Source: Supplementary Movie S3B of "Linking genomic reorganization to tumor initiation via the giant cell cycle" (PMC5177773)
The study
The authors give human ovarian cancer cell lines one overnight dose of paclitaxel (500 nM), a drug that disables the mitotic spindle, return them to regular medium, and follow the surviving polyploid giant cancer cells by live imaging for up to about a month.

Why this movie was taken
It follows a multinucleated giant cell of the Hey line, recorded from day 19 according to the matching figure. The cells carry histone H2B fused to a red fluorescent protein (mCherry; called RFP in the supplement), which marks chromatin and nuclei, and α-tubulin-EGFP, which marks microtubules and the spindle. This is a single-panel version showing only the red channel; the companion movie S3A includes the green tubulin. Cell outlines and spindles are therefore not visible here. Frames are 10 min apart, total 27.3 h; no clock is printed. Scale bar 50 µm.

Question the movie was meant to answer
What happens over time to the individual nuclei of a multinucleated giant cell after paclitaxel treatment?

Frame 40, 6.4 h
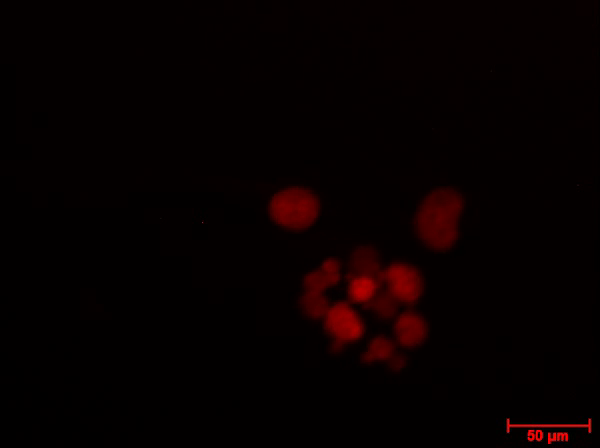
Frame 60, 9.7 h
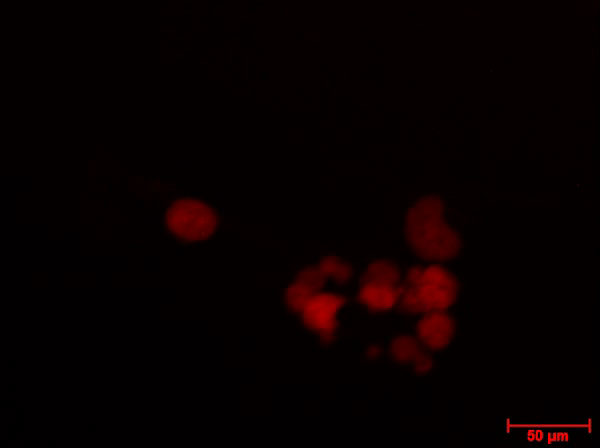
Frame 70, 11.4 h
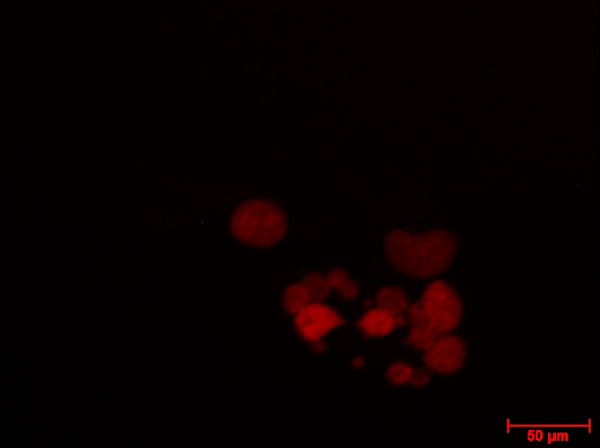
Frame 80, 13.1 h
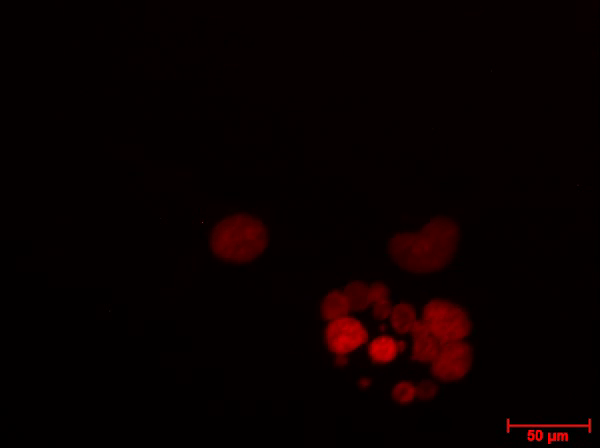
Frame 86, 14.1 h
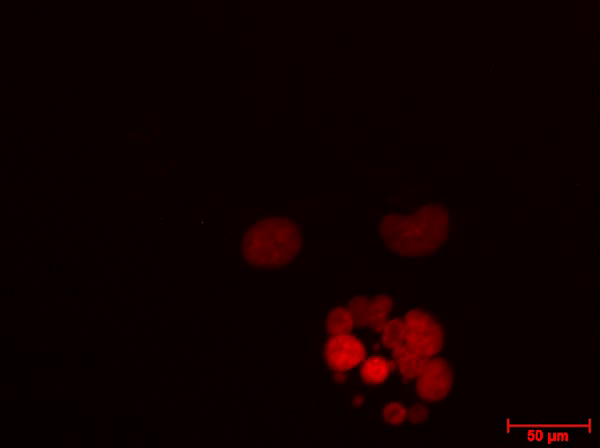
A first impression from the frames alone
The giant cell's nuclei load H2B-mCherry for many hours without mitosis while nearby cells do not. Frames: the clustered nuclei brighten from the mid-movie until most are clipped by about 20-23 h. The two daughters in the same field stay dim, so exposure or lamp drift is excluded. The earlier measurement was roughly a doubling between 6.4 and 18.1 h, and tubulin-EGFP also rose in the companion recording. Several large nuclei also look wider by 17 h than at 4-6 h. Knowledge: endocycling cells replicate without mitosis, and stress or cell state can change transgene promoter activity. Inference: one cytoplasm has either switched on both reporters strongly or is growing, with or without endoreplication. The parallel tubulin rise favours a general expression or biosynthesis surge. Clipping makes the late rise a lower limit.

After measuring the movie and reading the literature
One giant cancer cell abruptly boosts both reporters
In one of four filmed drug-surviving cells, a giant cell nearly tripled the tagged histone in its nuclei over about 16 hours and raised tagged tubulin even more, without dividing, while two small cells beside it gained almost none; the cause was not tested, but more tag production fits better than DNA copying alone.

What is untested comes first: nothing in these data measures DNA, transcripts or protein turnover, so the cause of the brightening is inferred. It is also one cell: none of three other treated movies (S2, S4, S7) shows it.

The brightening itself is real. After the two small cells have parted (4.4 h), the giant cell's summed H2B-mCherry climbs from 601 to 1736 units by 20.8 h, and by 1.8-fold up to 16 h, before clipping matters. The rate accelerates. In the same frames one small cell stays at 139 +/- 5 and the other drifts down. Both roughly keep their total when their chromatin condenses for mitosis, so the measure is close to linear. Of 14 objects in the giant cell, 10 could be tracked from frame 78 to 117 and 9 rise; the exception is a tiny shrinking fragment. The large nuclei do not widen in this period, although they did between 5 and 13 h. Tubulin-EGFP rises fourfold by 16 h and ninefold by 21 h, while the cytoplasm stays dark in red, so green does not leak into the nuclear signal.

A cell-wide rise in reporter accumulation fits best. Tubulin outpaces histone, and a near-tripling in 16 h exceeds one genome doubling in cells reported to spend about 31 h in S/G2. Several results do not help or go the other way. Gain per nucleus follows area and starting content, which shared import and joint replication both predict. Figure 3D shows nuclei of one giant cell changing phase largely together, so their parallel gain is not evidence against replication. Red and green rates correlate weakly (rho 0.6, p 0.051), and green falls near frame 130 when red does not. Untreated nuclei gain about 1.6-fold in an interphase, so part of the rise may be ordinary.

Two cautions concern the source. The small cells are not proven daughters: the giant loses no red when they leave and they contain little tubulin-EGFP, although overlap or focus could hide them beforehand. And Figure 2c panels stamped 15:30 and 19:30 resemble the movie at about 6 and 9.5 h.

The paper already reports the tubulin and nuclear-size increase in this cell and calls it endocycling. What is left as new is the measured histone rise and a caution, from one cell, about reading tagged-histone brightness as DNA content, as a related paper does. EdU plus a DNA dye would decide.

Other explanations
1. Endoreplication as the main cause, about 15%; as a contributor, about 45%. FOR: no mitosis, early area growth, authors' reading; gain scales with starting content. Synchrony of nuclei is NOT evidence against it: the S11 legend says asynchronous, but in Fig. 3D the nuclei of one giant cell change FUCCI colour largely together. AGAINST: tubulin excess and speed. More DNA could also supply more transgene copies and so raise both.
2. Pre-death or stress trigger, about 25% (may lie behind the best explanation). FOR: NF-kB/TNF pathways raised in Hey/SKOV3 giant cells at day 3. AGAINST: that inflammation declines by 2-3 weeks; this cell does not die on film; S4, which dies, has no comparable surge. Promoters are not named in the Methods passage read.
3. Field-wide display, lamp, focus or bleed-through artefact, under 3%. Local focus and flattening of the giant changed between 5 and 13 h and may inflate the early area growth.
4. Bleaching hides gain in the small cells, about 10%; it would act on the giant too.
5. Fusion or engulfment, under 3%: nothing joins the cluster after 4 h.
SIDE FINDING, n = 1 event with two cells: they are not proven daughters. The cluster's red does not fall when they part (608-630 before, 599 after) and the total rises by about 270, their own content, in 20-30 min. They carry little tubulin-EGFP (0-6 against 22-25 around the giant; about 14 in mitosis). A separate dim clone is plausible (dim red, green-poor cells exist in S1); prior overlap, up to 318 near-clipped pixels or an out-of-focus position leave budding possible.

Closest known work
Nearest: PMC5177773 (source, opened): tubulin and nuclear-size increase in this very cell, read as endocycling. Left as new: the quantified, accelerating H2B rise with flat neighbours, and that tubulin outpaces it.
PMC9957731 (passages read): same reporter pair in ovarian cancer organoids; a legend takes H2B-mCherry colour as 'indicating relative DNA contents'. The present cell is a caution for such use, not a disproof.
PMC8481288 (passages read): population RNA-seq of Hey/SKOV3 paclitaxel giant cells, NF-kB/TNF up at day 3; not live single cells.
PMC11050069 (passages read): bulk transcriptomes linking polyploidy to hypertranscription.
PMC6123973 (abstract only): DNA dye for live DNA content.
Search limited to open PubMed Central titles and abstracts; no paper found on a joint reporter surge in one giant cell.

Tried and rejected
Field-wide lamp, gain or focus drift (2 of 2 neighbours flat); strongly non-linear display (metaphase totals); bleed-through (dark cytoplasm); duplicated frames (minimum difference 0.60); area growth as sole cause (flat after 13 h). Sought and not found: repetition in S2, S4, S7. Dropped after re-checking: 'every nucleus gains' (9 of 10 tracked, 4 lost) and 'synchrony argues against replication' (Fig. 3D contradicts it). The cluster-only measure fails when a small cell touches it, so whole-field totals minus the two flat cells were used.

